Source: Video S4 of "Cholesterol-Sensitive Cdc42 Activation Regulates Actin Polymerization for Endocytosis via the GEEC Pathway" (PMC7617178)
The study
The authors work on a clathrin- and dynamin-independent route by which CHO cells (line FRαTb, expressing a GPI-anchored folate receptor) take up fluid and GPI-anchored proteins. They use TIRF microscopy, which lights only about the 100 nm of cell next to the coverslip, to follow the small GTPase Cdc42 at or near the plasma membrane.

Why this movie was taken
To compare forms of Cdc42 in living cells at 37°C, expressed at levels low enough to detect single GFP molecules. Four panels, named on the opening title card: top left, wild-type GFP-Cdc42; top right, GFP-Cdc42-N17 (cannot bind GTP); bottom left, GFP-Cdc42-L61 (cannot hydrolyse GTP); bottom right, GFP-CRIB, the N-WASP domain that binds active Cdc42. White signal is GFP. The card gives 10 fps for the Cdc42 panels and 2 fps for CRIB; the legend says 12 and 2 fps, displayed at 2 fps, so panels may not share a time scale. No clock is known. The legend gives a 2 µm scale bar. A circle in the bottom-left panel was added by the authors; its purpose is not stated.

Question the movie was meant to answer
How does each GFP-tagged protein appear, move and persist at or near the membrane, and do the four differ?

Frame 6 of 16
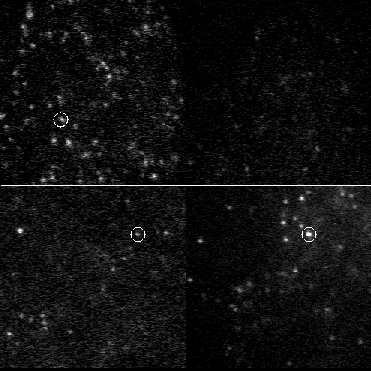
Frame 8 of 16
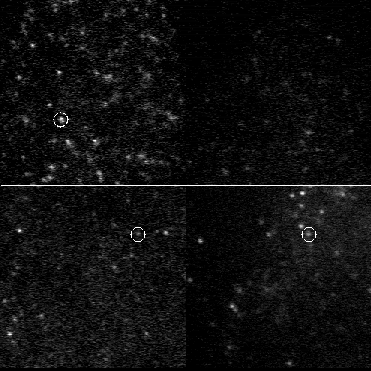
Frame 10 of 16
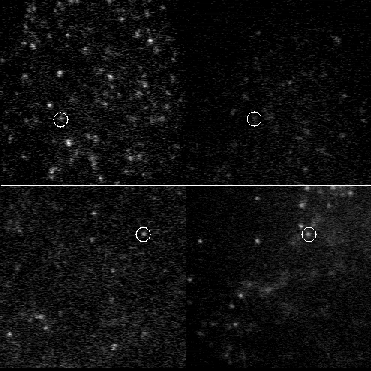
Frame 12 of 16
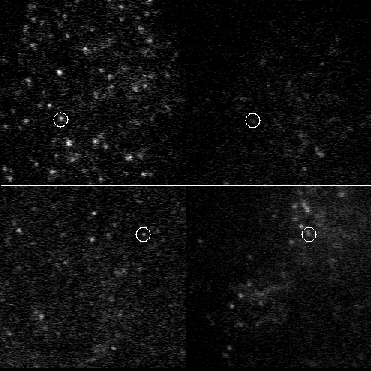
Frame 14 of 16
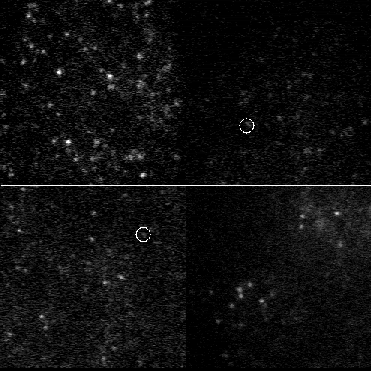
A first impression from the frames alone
Active-Cdc42 sites are reused along one nearly straight line at the margin of the CRIB haze. Seen: CRIB puncta in frames 5-16 repeatedly fall on one nearly straight column along the haze boundary. Three or four are stacked on it in frames 8-9, and other positions on the same line light up in other frames. By eye the gaps look fairly even, but I have not measured them. Established: Cdc42 and N-WASP act at cell edges and on actin-linked structures, and CRIB binds GTP-Cdc42. Inference: active Cdc42 may be restricted to a linear scaffold such as the cell margin, an actin bundle, a membrane fold or a tubule, with activation moving among positions on it. The notes treat this group only as a cluster.

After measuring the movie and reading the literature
CRIB spots: a short row, probably chance
A handful of spots marking active Cdc42 do fall in a short vertical row in one cell, but the row is not clearly better than chance alignments expected in a crowded patch, and none of its positions is clearly used twice.

GFP-CRIB reports active Cdc42, and in this one cell it appears as bright, nearly stationary spots near the coverslip. The first reader saw spots repeatedly falling on one straight column at the haze edge and suggested a linear scaffold. The tests that could settle that, an actin or membrane marker with CRIB and a CRIB that cannot bind Cdc42, are not available, and no other opened movie contains CRIB.

The spots are real. Over frames 5-16 five positions lie within about one pixel of x=113, and three are neatly in line in frame 9. There is no drift. They switch on and off at different times, so a camera smear or ghost is unlikely.

The stronger wording fails. Only 21 of 52 detections in the cluster fall on the column, and frames 5-7 show a broad group. The circled spot is over six pixels away. Gaps of 5, 7, 11 and 10 pixels are not clearly regular. None of the five positions goes dark and relights within 1.5 pixels; the spot beside the circle is one ten-frame dwell.

Is the row unusual for a crowded patch? Shuffling sites locally gives lines as long about as often: p 0.53-0.78 for 56 sites, 0.12-0.13 for the brightest 37. Some results lean the other way. Restricting to vertical or near-vertical lines in the brightest set gives p 0.008-0.05, but that direction was chosen after seeing the row. Among tighter settings this column reaches p=0.08 twice, and the lowest, 0.02, belongs to a different diagonal line; frame 9 alone gives 0.09. Planted lines of eight to ten sites are found in at least 97% of runs, six-site lines in only 22-43%. A short real line is therefore unproven, not excluded. Five non-CRIB sets show no excess.

The haze rises gradually towards the cluster, steepest near the column, where spot light may contribute. Figure 6D shows the same cell more widely: the cluster looks irregular and similar spots lie elsewhere, including outside the haze. A margin or scaffold is not identified. Straight actin bundles exist in these cells, without CRIB beside them.

The paper already reports the sound part: CRIB held at discrete spots for 4-10 s, inferred to be actin-rich domains. The nearest later paper I opened describes Cdc42-linked puncta at leading edges, not a row. I judge chance alignment most likely, about 75%, for this single cell.

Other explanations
1. Real linear scaffold (stress fibre, fold, margin), about 15%. FOR: the suggestive p values above; straight actin bundles exist in control cells (Fig. S3B); the authors link Cdc42 sites to actin. AGAINST: no significant alignment at free orientation; no marker.
2. Loose preference for a border, without a line: compatible with chance alignment and could contribute (about 30%). FOR: the cluster sits on the haze rise. AGAINST: Fig. 6D shows similar spots inside and outside the haze; illumination shape and spot light confound the gradient.
3. Camera or optical artefact (column smear, ghost), under 5%. FOR: the row is parallel to the image axis. AGAINST: discrete spots with different on-times.
4. One molecule hopping, about 3%. AGAINST: two or three members are on together in frames 5-10 and 14.

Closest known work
PMC7617178 (source, opened): same cell; CRIB dwells at discrete spots 4-10 s, at inferred actin-rich sites; no linear arrangement.
PMC4712783 (nearest other paper, opened, passages): GRAF1 assembles at discrete Cdc42-enriched puncta, abundant at the leading edge of HeLa cells, lifetimes about 10-18 s; edge-biased puncta, but no straight row and no CRIB seen in the passages read.
PMC5943408 (opened, passages): TIRF of CLIC/GEEC sites, ARF1 and CDC42 arriving over 60 s; cites CLICs at the leading edge; no linear array seen.
PMC4766498 (abstract only, not opened): Cdc42 active at the fibroblast leading edge.
Left as new: only the row itself, which is not established.

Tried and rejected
Fixed vertical-column test without minimum separation: p down to 0.008 in bright spots; set aside because direction was post hoc, and the any-orientation test gives 0.12-0.78. Tight-strip scan: one p=0.02, another line. Panel-wide reuse: 4 event pairs relight within 1 px against 0.5 expected, all off this column; blinking and threshold dropouts were not separated from new molecules, so no claim. Circle fragments were masked. First script failed on an import.

